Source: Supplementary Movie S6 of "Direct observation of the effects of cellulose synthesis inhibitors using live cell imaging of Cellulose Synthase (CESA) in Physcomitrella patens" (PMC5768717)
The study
The authors tag cellulose synthase (CESA) proteins in the moss Physcomitrella patens, film them in living protonemal filaments (filaments that extend by tip growth), and test two cellulose synthesis inhibitors, DCB and isoxaben.

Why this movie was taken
It is the representative solvent control (0.05% ethanol, no inhibitor) for the mEGFP-PpCESA8 inhibitor tests. The cell is from a ppcesa8 knockout line expressing mEGFP-PpCESA8 from the rice Actin1 promoter. The single greyscale channel shows mEGFP fluorescence, so bright signal is tagged PpCESA8; the paper treats small spots as cellulose synthesis complexes and sets apart those whose size, speed or brightness suggests vesicles. Variable angle epifluorescence microscopy, which favours signal near the cell surface, 100x TIRF objective. One panel, one frame every 2 s, 301 frames; the printed clock (min:s) runs 00:00 to 10:00. Scale bar probably 5 µm (value given for the matching figure, not printed in the movie).

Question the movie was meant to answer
Without inhibitor, how are the mEGFP-PpCESA8 spots distributed at the cell surface, and what do they do over time?

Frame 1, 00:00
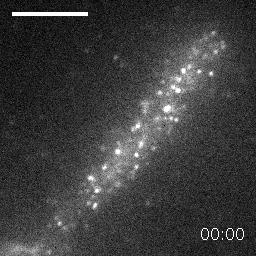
This moss filament cell builds its wall with cellulose synthase complexes, multi-subunit enzymes in the plasma membrane that draw UDP-glucose from the cytoplasm and spin glucan chains outward, where they bundle into microfibrils. In other plants, CESAs are assembled in the Golgi and delivered by vesicles; once active, a complex is thought to be pushed through the membrane by its own stiffening product, often along cortical microtubules. Movement can therefore report synthesis. Here mEGFP-PpCESA8 replaces the missing native protein, but the rice Actin1 promoter sets its level, so spot number need not match wild type. With solvent only, the cell provides the baseline of spot density and motion against which DCB and isoxaben are judged.

At the start, the cell already holds a few dozen separate PpCESA8 spots, scattered unevenly along the strip of its curved surface that lies within the illuminated layer; the dark flanks need not lack CESA. The small spots are probably membrane complexes, some too close together to resolve. One larger, brighter body near the middle is more likely a vesicle, Golgi body or cluster. The haze between spots is probably out-of-focus intracellular PpCESA8 plus autofluorescence. A single frame cannot show which spots are moving, and so which are likely to be making cellulose.

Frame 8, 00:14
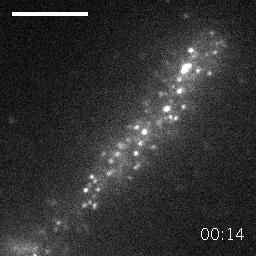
The cell runs two PpCESA8 populations on different timescales. Many small spots hold nearly the same arrangement for 14 s, such as the pair beside the bright central body, as expected of complexes held in the plasma membrane. Any shift is around 0.1 µm, taking the bar as 5 µm; that would fit slow, synthesis-driven travel but is too small to establish it yet.

Larger bright bodies come and go between 2 s frames. One is in the cell's middle stretch only at 00:02; another flares nearer the lower end at 00:10. These are probably Golgi bodies or vesicles moving in and out of the thin illuminated cortex. Bulk flow is an unlikely carrier, because this moss lacks cytoplasmic streaming and its organelles move slowly (PMC3476433). The bright mass now over an earlier spot may be another visitor, not a complex gaining enzyme.

A few spots appear within seconds and stay, including one just below the central body, suggesting delivery or a compartment pausing at the cortex. The central body has barely moved, so a tight cluster or tethered compartment now fits better than a free vesicle.

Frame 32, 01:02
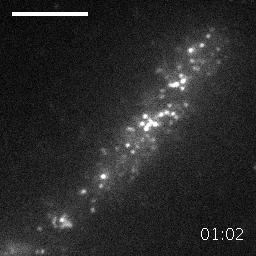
The cell appears to be placing new PpCESA8 at its surface while spots already there creep along. Just beside the central body, a bright compartment-sized mass lingers from about 00:22 to 00:38; by 00:46 a row of separate small spots occupies that site and holds to 01:02. A Golgi body or vesicle cluster probably paused there and delivered complexes. Arabidopsis Golgi bodies do this, though here the compartment may simply have left and unmasked them.

The central body moves too: it shifts about 0.27 µm in 48 s, roughly 0.34 µm/min. Its neighbours travel similar distances in differing directions while one bright spot near the far end stays put, so stage drift is unlikely. This favours complexes propelled by glucan synthesis, although faster-moving compartments coexist: a large body shows at 00:22 but not 00:30. The bright mass over the earlier spot lingered until about 00:30, so it paused rather than merely passed.

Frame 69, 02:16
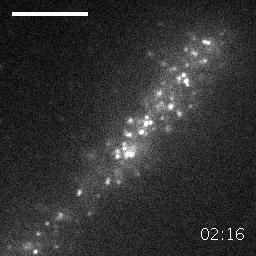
The cell keeps turning over compartment-sized PpCESA8 signal beneath the membrane while longer-lived spots travel within it. Two spots from the row placed beside the central body remain traceable for 74 s: one moves about 0.5 µm, the other about 0.3 µm, and their spacing grows from roughly 0.4 to 0.7 µm. A shared drift could not separate them, so membrane complexes propelled by their own glucan chains fit best, at about 0.2-0.4 µm/min. Delivery to that row remains likely but unproven.

Bright masses give way to spots at other sites too. The ragged mass toward the lower end breaks into faint spots by 01:14, and the mass toward the far end resolves into three spots by 02:04. A hazy patch gathers below the centre at 02:04 and contains bright bodies by 02:16, perhaps another Golgi body pausing there.

The crowded central group thins after 01:26, but the original central body stays traceable. It travels another 0.5 µm toward the far end at about 0.4 µm/min, like its neighbours, while dimming to roughly half its former contrast. It is therefore probably one or more membrane complexes that lost an unresolved neighbour or overlying compartment, though bleaching could contribute.

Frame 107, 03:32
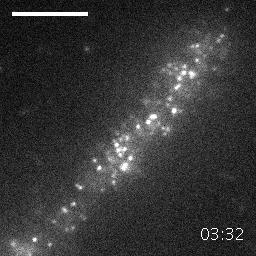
The cell now shows a clearer arrival-then-travel sequence. A bright PpCESA8 spot absent at 02:16 is in the middle stretch from about 02:22, then advances toward the far end until 03:32, covering about 0.35 µm at roughly 0.3 µm/min. That fits a complex reaching the membrane and being pushed by the cellulose it spins, though its brightness could mean several unresolved complexes or a slow compartment.

Large bodies also visit the cortex briefly. A mass sits near the far end at 02:42, and by 02:54 a similar one covers the triplet of spots about 2 µm away. Nothing links the two positions in the frames between, and this moss has no cytoplasmic streaming (PMC3476433), so these are more likely separate Golgi bodies or vesicle clusters than one racing carrier. By 03:20 the second has given way to separate spots, more than the original three, which suggests but does not prove delivery.

Toward the lower end, the sparse surface at 02:54 regains spots, including two that persist beside the lower cluster. Supply or unmasking therefore offsets losses, while fresh haze gathers at the lowest edge.

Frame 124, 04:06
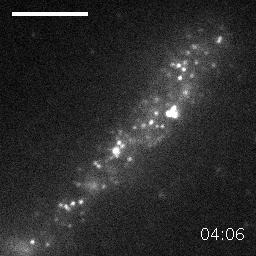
The cell keeps both PpCESA8 populations working: slow surface complexes and brief supply traffic beneath them. The pair beside the lower side of the central group converges steadily, closing from about 0.6 to 0.25 µm in 34 s, so each travels at roughly 0.3 µm/min toward the other. Opposite movement rules out shared drift and fits separate complexes pushed by their own glucan, perhaps along oppositely directed tracks, although microtubules are unlabelled here.

A spot farther toward the far end barely moves until 04:00; six seconds later a lobed mass about 0.8 µm across covers it. That is too sudden and large for one complex and is probably a Golgi body or vesicle cluster arriving. The ring-like central group loosens because its members travel apart: six of them remain traceable to 04:06, some neighbours separating from about 0.45 to 0.65 µm and others closing, while brief bright bodies flare over them. The general dimming at 04:06 is display scaling, since the dark background dims as well.

In the lower row, a spot visible by 03:44 persists to 04:06, a candidate delivery.

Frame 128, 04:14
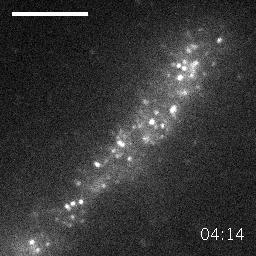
The cell's cortical visitor has largely left within seconds, while the surface complexes stay put. The lobed PpCESA8 mass splits into two bodies by 04:08, and by 04:10 only the upper one remains as a compact spot, holding position to 04:14. Such rapid loss fits a Golgi body or vesicle cluster moving off, not complexes dispersing at their crawling pace. The remnant lies within about 0.1 µm of the spot present before the visit, and has a similar slightly elongated form, so it is most likely that spot unmasked.

The central group shows equally brief traffic: its brightest body vanishes by 04:08 as another appears about 1.3 µm away. One carrier would have needed roughly 40 µm/min, more than ten times the usual speed of Golgi bodies in this moss, which has no streaming (PMC3476433); two separate visitors are therefore more likely.

The converging pair below this group now merges into one unresolved spot, as its earlier closing rate predicts; whether the complexes meet or pass on neighbouring tracks is unclear. In the lower row, three spots persist. A fourth, outermost one lasts only from 04:06 to 04:08, so it was probably a compartment and not a complex being removed.

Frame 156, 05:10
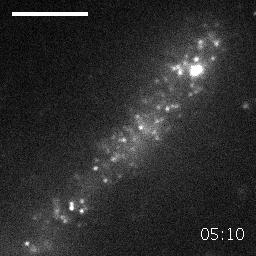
The cell lets a compartment linger at the cortex while complexes keep crawling. A large bright PpCESA8 body shows just below the far-end group by 04:16, fades around 04:28, lies about 1 µm farther on from 04:44 and sits beside that group at 05:10. If it is one body, it moved about 1.5 µm between 04:24 and 05:10 in stops and starts, averaging 2 µm/min. That resembles the slow stop-and-go movement of Golgi bodies in this moss (about 45 nm/s, or 2.7 µm/min; PMC3476433), though successive visitors are possible.

The compact remnant of the earlier visitor proves composite: from 04:32 it resolves into spots that spread to about 0.6 µm. Because the spot there was already elongated before the visit, these are probably complexes that had been lying unresolved at one site. Nearby, one persistent spot advances about 0.35 µm while another appears by 04:32 and hardly moves, perhaps a fresh arrival not yet synthesising. Neighbours taking different paths at 0.3–0.4 µm/min again fit propulsion by glucan.

In the lower row, two spots merge by 04:42 and emerge as a differently oriented pair at 05:10, suggesting that complexes can pass closely without fusing. Fainter small spots at 05:10 largely reflect display scaling.

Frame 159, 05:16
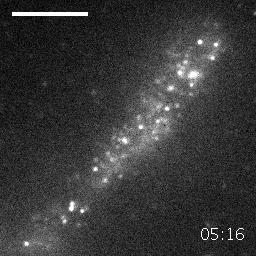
The cell's lingering cortical visitor is now shifting and dimming while the membrane complexes hold station. The large PpCESA8 body drifts about 0.3 µm toward the lower end in 6 s, roughly 3 µm/min: ten times the complexes' pace, but ordinary for a Golgi body in this moss (about 2.7 µm/min; PMC3476433). It dims and shrinks after 05:12, as a Golgi body would if it sank deeper into the cell. The small spot below it was already present, so I cannot credit it as a delivery. Other nearby spots shine more strongly as the body fades, which is mostly display rescaling and supports that reading of their faintness at 05:10.

A second arrival may be under way: a faint patch midway toward the central group brightens into a compact body by 05:16. Beyond the large body, a bright visitor shows only at 05:12, about 0.6 µm from a spot that itself persists throughout, suiting a vesicle.

Two bright spots in the central group hardly move, as expected of synthesis-driven travel over 6 s. In the lower row, the upper member of one pair disappears by 05:16 after standing nearly still for about 90 s, so it may have been a tethered compartment that left, though internalisation is possible.

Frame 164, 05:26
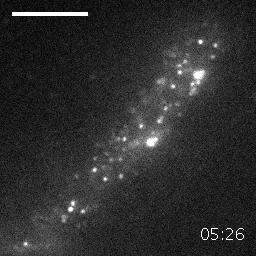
The cell has not released its cortical visitor, as my last note suggested: the PpCESA8 body toward the far end swells abruptly between 05:18 and 05:20, stays intense until 05:24, then shrinks to a lobed remnant by 05:26. A jump within 2 s is far too quick for enzyme synthesis. It probably reflects a Golgi body rising into the illuminated cortex or a second one joining it.

Just below this body, an extra small spot appears beside an older one by 05:22 and persists to 05:26. That makes it a candidate delivery, although the shifting body could simply have unmasked it.

Another lobed mass, about 0.8 µm long, emerges between 05:24 and 05:26 beyond the middle stretch, covering a small spot that had held its place since 05:16. Haze had gathered around that site by 05:24, which suggests a compartment moving in beneath a membrane complex.

Most other small spots shift by 0.1 µm or less, so supply traffic surges past without dragging the surface complexes along, as expected if these are anchored by their glucan in the wall.

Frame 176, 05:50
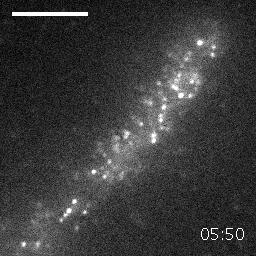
The cell keeps gaining PpCESA8 at its cortex in bursts while the surface complexes creep on. The mass beyond the middle stretch shifts about 0.6 µm by 05:30, is gone at 05:34, returns from 05:38 to 05:42, then vanishes again as a similar body shows about 1.6 µm toward the lower end at 05:46. One carrier would need more than 20 µm/min in a moss without streaming (PMC3476433), so successive Golgi bodies or vesicle clusters are more likely. The small spot beneath keeps its place through both visits, so it is probably in the membrane. A second spot beside it stands out by 05:50.

The strongest delivery candidate is near the group toward the far end: a spot switches on by 05:34, where none was visible or obviously masked at 05:30, and holds within about 0.1 µm to 05:50. In Arabidopsis, newly arrived complexes stand still for 60–90 s before travelling (PMC8745698), so stillness does not count against delivery. Bright bodies flicker around it before separate spots resolve.

In the lower row, a pair separates from about 0.4 to 0.7 µm, each member moving oppositely at roughly 0.4 µm/min. This again favours glucan-driven travel over shared drift.

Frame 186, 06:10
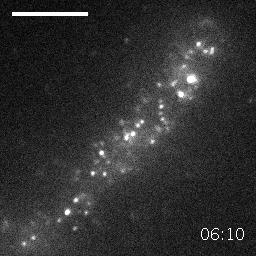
The cell brings another large PpCESA8 carrier into the group toward the far end: a body about 0.7 µm across dominates it at 06:10 but was absent four seconds earlier, much too abrupt for complexes gathering at their crawling pace. It is probably a Golgi body or vesicle cluster. A smaller visitor just below this group was briefer, bright at 06:00 but absent at 05:56 and 06:04.

Possible deliveries follow similar traffic. In the middle stretch, a bright spot stands out by 06:00 and persists to 06:10. Closer to the centre, a second spot joins an older one by 06:06 after haze gathers nearby, and remains. Unmasking is still possible.

Meanwhile the surface complexes keep their own courses. At the far end, a pair closes from about 0.5 to 0.25 µm by 06:06, then merges optically. Below the large body, another pair spreads from about 0.3 to 0.4 µm in 20 s. Opposite changes in neighbouring pairs again favour individual, glucan-driven travel over shared drift.

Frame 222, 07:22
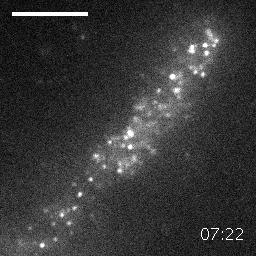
The cell's surface complexes now give the clearest evidence yet of sustained, individual travel. Just above the lower row, two PpCESA8 spots move in opposite directions throughout, each covering about 0.4-0.5 µm in 72 s while their spacing grows from roughly 0.8 to 1.2 µm. A third spot nearby advances about 0.45 µm toward the far end at a similarly even pace. Steady speed with differing headings fits propulsion by each complex's own glucan. The lower row's brightest spot resolves into two by 06:58, so its brightness came from unresolved neighbours.

Supply traffic stays intermittent. The 06:10 carrier has gone by 06:12, and a compartment lingers below the central group around 06:46-07:10 before small spots and haze replace it. The central pair meets by 07:10; two unequal spots appear there at 07:22, perhaps after passing.

The vertical row in the middle stretch disperses, whereas the far end becomes crowded by 07:10 and remains so. Delivery probably contributes: just below the far-end crowd a bright spot switches on at about 06:56, at a previously dark site, and then moves less than 0.1 µm to 07:22, as a complex pausing after arrival would. Some bright members may still be compartments.

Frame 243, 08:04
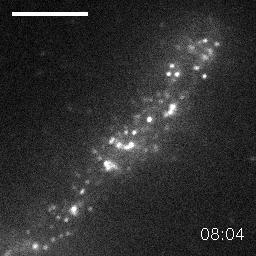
The cell gains a bright new PpCESA8 spot while crowded membrane complexes travel apart. In the middle stretch a spot switches on between 07:56 and 07:58 at a site that was dark before, then stays bright and within 0.1 µm of its place to 08:04. A large carrier lay more than 1 µm away at the time. This is a strong candidate for a complex, or several, reaching the membrane, though a compartment tethering there would look the same so far.

Near the far end, one bright spot resolves by 07:44 into a pair that spreads from about 0.3 to 0.6 µm by 08:04; a third spot, clear from 07:50, completes a triangle. The merged central pair likewise separates, from roughly 0.3 to 0.5 µm after 07:44. This supports complexes passing without fusing, though a bright mass at 07:28 breaks the tracking. Just above the lower row, two spots approach, from about 1.2 to 0.7 µm, each at roughly 0.35 µm/min, as expected of individual glucan-driven travel.

Large carriers, probably Golgi bodies or vesicle clusters, surge through more briefly: one beside the central group at 07:56 was absent 6 s earlier and is gone by 08:04, when others cover persistent spots on both sides of that group.

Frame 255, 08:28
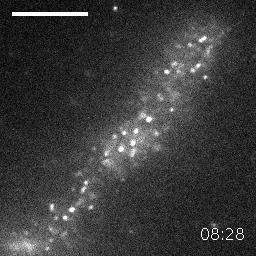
The cell's surface complexes keep individual, even courses while carriers surge past beneath them. The upper pair of PpCESA8 spots in the central group widens steadily from about 0.55 to 0.8 µm in 24 s, and the pair just above the lower row continues closing, from about 0.7 to 0.45 µm. Each spot travels at roughly 0.3 µm/min, as expected of glucan-driven movement. The triangle toward the far end also spreads, but its dimmed third member may have lost an overlying compartment. The bright middle spot that arrived at 07:58 moves less than 0.1 µm. In Arabidopsis, arriving complexes stand still for 60–90 s while vesicles tether and fuse, before travel begins (PMC8745698), so it may be paused after delivery; a tethered compartment also fits.

Both masses seen at 08:04 have left by 08:08, and each site then shows a persistent small spot, probably unmasked. Another carrier reaches the far-end group by 08:12, peaks at 08:16 and is gone by 08:24.

Another delivery candidate is in the central group: a spot resolves by 08:12 from a bright cluster and holds its place to 08:28. Haze from deeper PpCESA8 now obscures the lower row, so its missing spots need not be lost.

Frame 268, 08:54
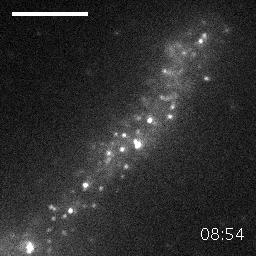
The cell keeps its surface complexes on course while fresh carriers surge in beneath them. The converging PpCESA8 pair just above the lower row becomes one unresolved spot by 08:54, as its closing rate predicts. In the central group, the upper pair widens from about 0.8 to 0.95 µm while its left-hand member and the next spot draw together. Such mixed directions still fit individual glucan-driven travel. The bright middle spot again barely moves.

A lobed carrier beside that spot at 08:40 was absent at 08:36 and has left by 08:46. By 08:54 others, probably Golgi bodies or vesicle clusters, light up the lowest edge and cover a close central pair. One member of that pair was visible by 08:36, so it is a candidate delivery, as is a faint spot that settles right of the converging pair.

Near the far end, one spot fades after 08:40 while its close neighbour persists, suggesting departure, internalisation or bleaching rather than general dimming.

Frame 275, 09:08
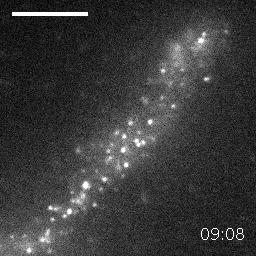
The cell sends several brief PpCESA8 carriers through its central cortex, while the longer-lived spots beneath them stay in place. By 08:56 a two-lobed mass covers a persistent central spot; two seconds later that spot shines alone at the same site. So quick an exit fits a Golgi body or vesicle cluster leaving the thin illuminated layer. The mass over the nearby close pair has also thinned, and both members are there at 09:08, so both are probably membrane complexes. A third spot beside them is clear only now.

The likeliest addition lies left of the bright middle spot: a spot appears by 08:58 and holds to 09:08. Just below the central group, an older spot is brighter from 08:58 onward, perhaps gaining unresolved neighbours or an attached compartment. Conversely, a bright spot in the middle stretch is gone by 09:04 while its neighbour persists. It had been there for only about 10 s, since 08:54, so it was probably a vesicle or other compartment and not an established complex being removed.

The converging pair remains merged, and a new lobed mass, probably another carrier, gathers below it by 09:08.

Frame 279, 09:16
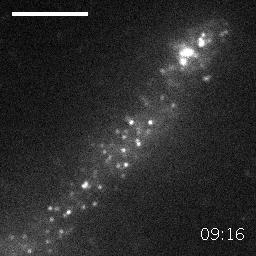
The cell assembles another large carrier at its far end: diffuse PpCESA8 haze at 09:08 concentrates from 09:14 into an intense two-lobed mass about 1.5 µm long by 09:16. Haze sharpening within seconds fits one or more Golgi bodies rising into the illuminated cortex, not complexes clustering. A compact body just below at 09:10-09:12 may have joined it. Much of the dimming elsewhere is probably display rescaling.

The third spot beside the close central pair is gone by 09:10, so it was probably a vesicle or other compartment, not a membrane complex as its neighbours seem to be; both of those remain. The candidate addition left of the bright middle spot persists, strengthening its case.

The mass below the merged converging pair leaves by 09:10, and a small spot holds its place near that site through 09:16, either delivered or unmasked. The merged spot is now elongated, perhaps the first sign of its members separating. Other surface spots barely shift, as expected of glucan-driven complexes over 8 s.

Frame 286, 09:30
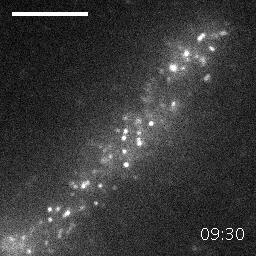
The cell clears its large far-end carrier from the cortex: the two-lobed PpCESA8 mass shifts shape for 12 s, then by 09:30 only a compact spot remains there. A bright body has appeared about 1.3 µm closer to the centre, where none was visible at 09:28. One carrier would need roughly 40 µm/min in a moss that lacks streaming (PMC3476433), so part of a split mass or a separate arrival is more likely. The remaining spot may have been delivered or unmasked. A better delivery candidate lies beyond the mass, where a small spot appears by about 09:20 and persists.

The bright middle spot, nearly still from 07:58 until about 08:45, is now under way. It has moved about 0.25 µm crosswise since 08:50, near 0.35 µm/min, the pace of established complexes. Arrival, pause and steady travel together make it this movie's best case for a complex delivered to the membrane and starting synthesis.

The earlier candidate addition left of it fades from 09:20 and is gone by 09:26. It was therefore probably a briefly tethered compartment, though internalisation is possible.

The merged converging pair now resolves into two spots about 0.35 µm apart. This supports passing without fusing, although traffic over them around 09:24–09:28 prevents assigning identities.

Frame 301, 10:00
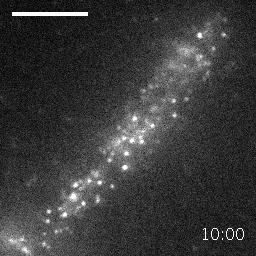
The cell ends this baseline with both PpCESA8 populations active. Both bright bodies left in the far-end group at 09:30 disappear by 09:36, so the compact remnant there was probably a compartment, not the delivered or unmasked complex I suggested.

A burst of carriers, probably Golgi bodies or vesicle clusters, crowds the middle stretch by 09:44. One bright member remains until 09:58 but is gone at 10:00. Beside it, a small spot clear by 09:44 persists, and two fainter spots toward the far end hold from 09:50 and 09:56. These are candidate deliveries, the last watched for only 4 s. Another large carrier appears above the lower row within the final 4 s.

The bright middle spot keeps travelling, about 0.15 µm in 30 s. The pair that merged above the lower row separates further along roughly the lines each member followed before they met, which strengthens the case for passing, although a third spot now stands beside them.

Longer-lived spots travel about 0.2 µm in 30 s, some toward the far end and others toward the lower end. Such opposing movement at 0.3–0.4 µm/min still fits glucan-driven complexes. Without inhibitor, the surface therefore stays populated by slow, individually moving spots despite continual turnover.

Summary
This moss filament cell carries PpCESA8 in plasma-membrane complexes that make wall cellulose, probably alongside CSLD proteins, since moss lacking CESAs still makes microfibrils (PMC11641006). Small, longer-lived spots, probably complexes, creep at a median of 0.30 µm/min (middle half 0.19–0.36, 239 tracks of at least 40 s, if the bar is 5 µm). Neighbours take different headings: two diverge from about 0.8 to 1.2 µm between 06:10 and 07:22, and others converge, merge optically and reappear separately. Stage drift cannot explain this; propulsion by each complex's own glucan can. The inhibitor movies of the same line support that cause: tracked identically, their spots move at a median of about 0.05 µm/min with DCB or isoxaben.

Larger bodies, probably Golgi bodies or vesicle clusters, light the cortex briefly, as at 04:06, 06:10 and 09:16. Most last a frame or two at one place, so their routes cannot be followed. One lingering body moved at 2–3 µm/min, like Golgi bodies in this moss, which has no streaming (PMC3476433). New spots also switch on abruptly and stay, as at 05:34, 06:56 and 07:58; others fade (09:20–09:26). The surface stays populated to 10:00, with its arrangement largely changed.

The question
Without inhibitor, a few dozen or more PpCESA8 spots lie unevenly along the visible cortex, in shifting clusters, rows and sparse stretches, at 00:00 and still at 10:00. Many persist for a minute or more, some for over four minutes, moving slowly on individual courses toward either end of the cell. Others appear, vanish or flare as compartments visit.

The movie answers this well for distribution, persistence and speed; opposing movement is best shown at 03:32–04:06, 06:10–07:22 and 08:04–08:28. Less certain are density and identities, because crowding merges spots. Delivery and removal remain inferred, and one movie per treatment cannot give the size of the inhibitors' effects.

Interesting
First, new spots arrive, pause, then run. Among 43 bright spots that switched on at dark sites and stayed over a minute, the first 15 s steps were about 0.05 and 0.03 µm, against 0.10 µm for established spots; later steps rose to 0.08 µm. The spot arriving at 07:58 stood still for about 45 s, then travelled at about 0.35 µm/min. Arabidopsis complexes pause 60–90 s on insertion (PMC8745698). My confidence in the pattern is high, in insertion moderate. Co-imaging exocyst markers would test it.

Second, approaching spots merge optically and later separate (04:14, 07:10–08:04, 08:54–09:30). After the last meeting, the members lie within about 0.2 µm of their extrapolated courses. Complexes may pass on neighbouring, oppositely directed tracks; I am moderately confident. Two-colour microtubule imaging, or photoconvertible CESA to mark one complex, would test it.

Third, some still spots vanish without ever travelling, such as the lower-row spot that stood from about 03:44 to 05:14. Tethered compartments may mimic insertion, so delivery rates scored by appearance alone would be too high. Its stillness is secure, its cause is not. Photobleaching a cortical patch while imaging a Golgi marker would separate insertion from tethering.

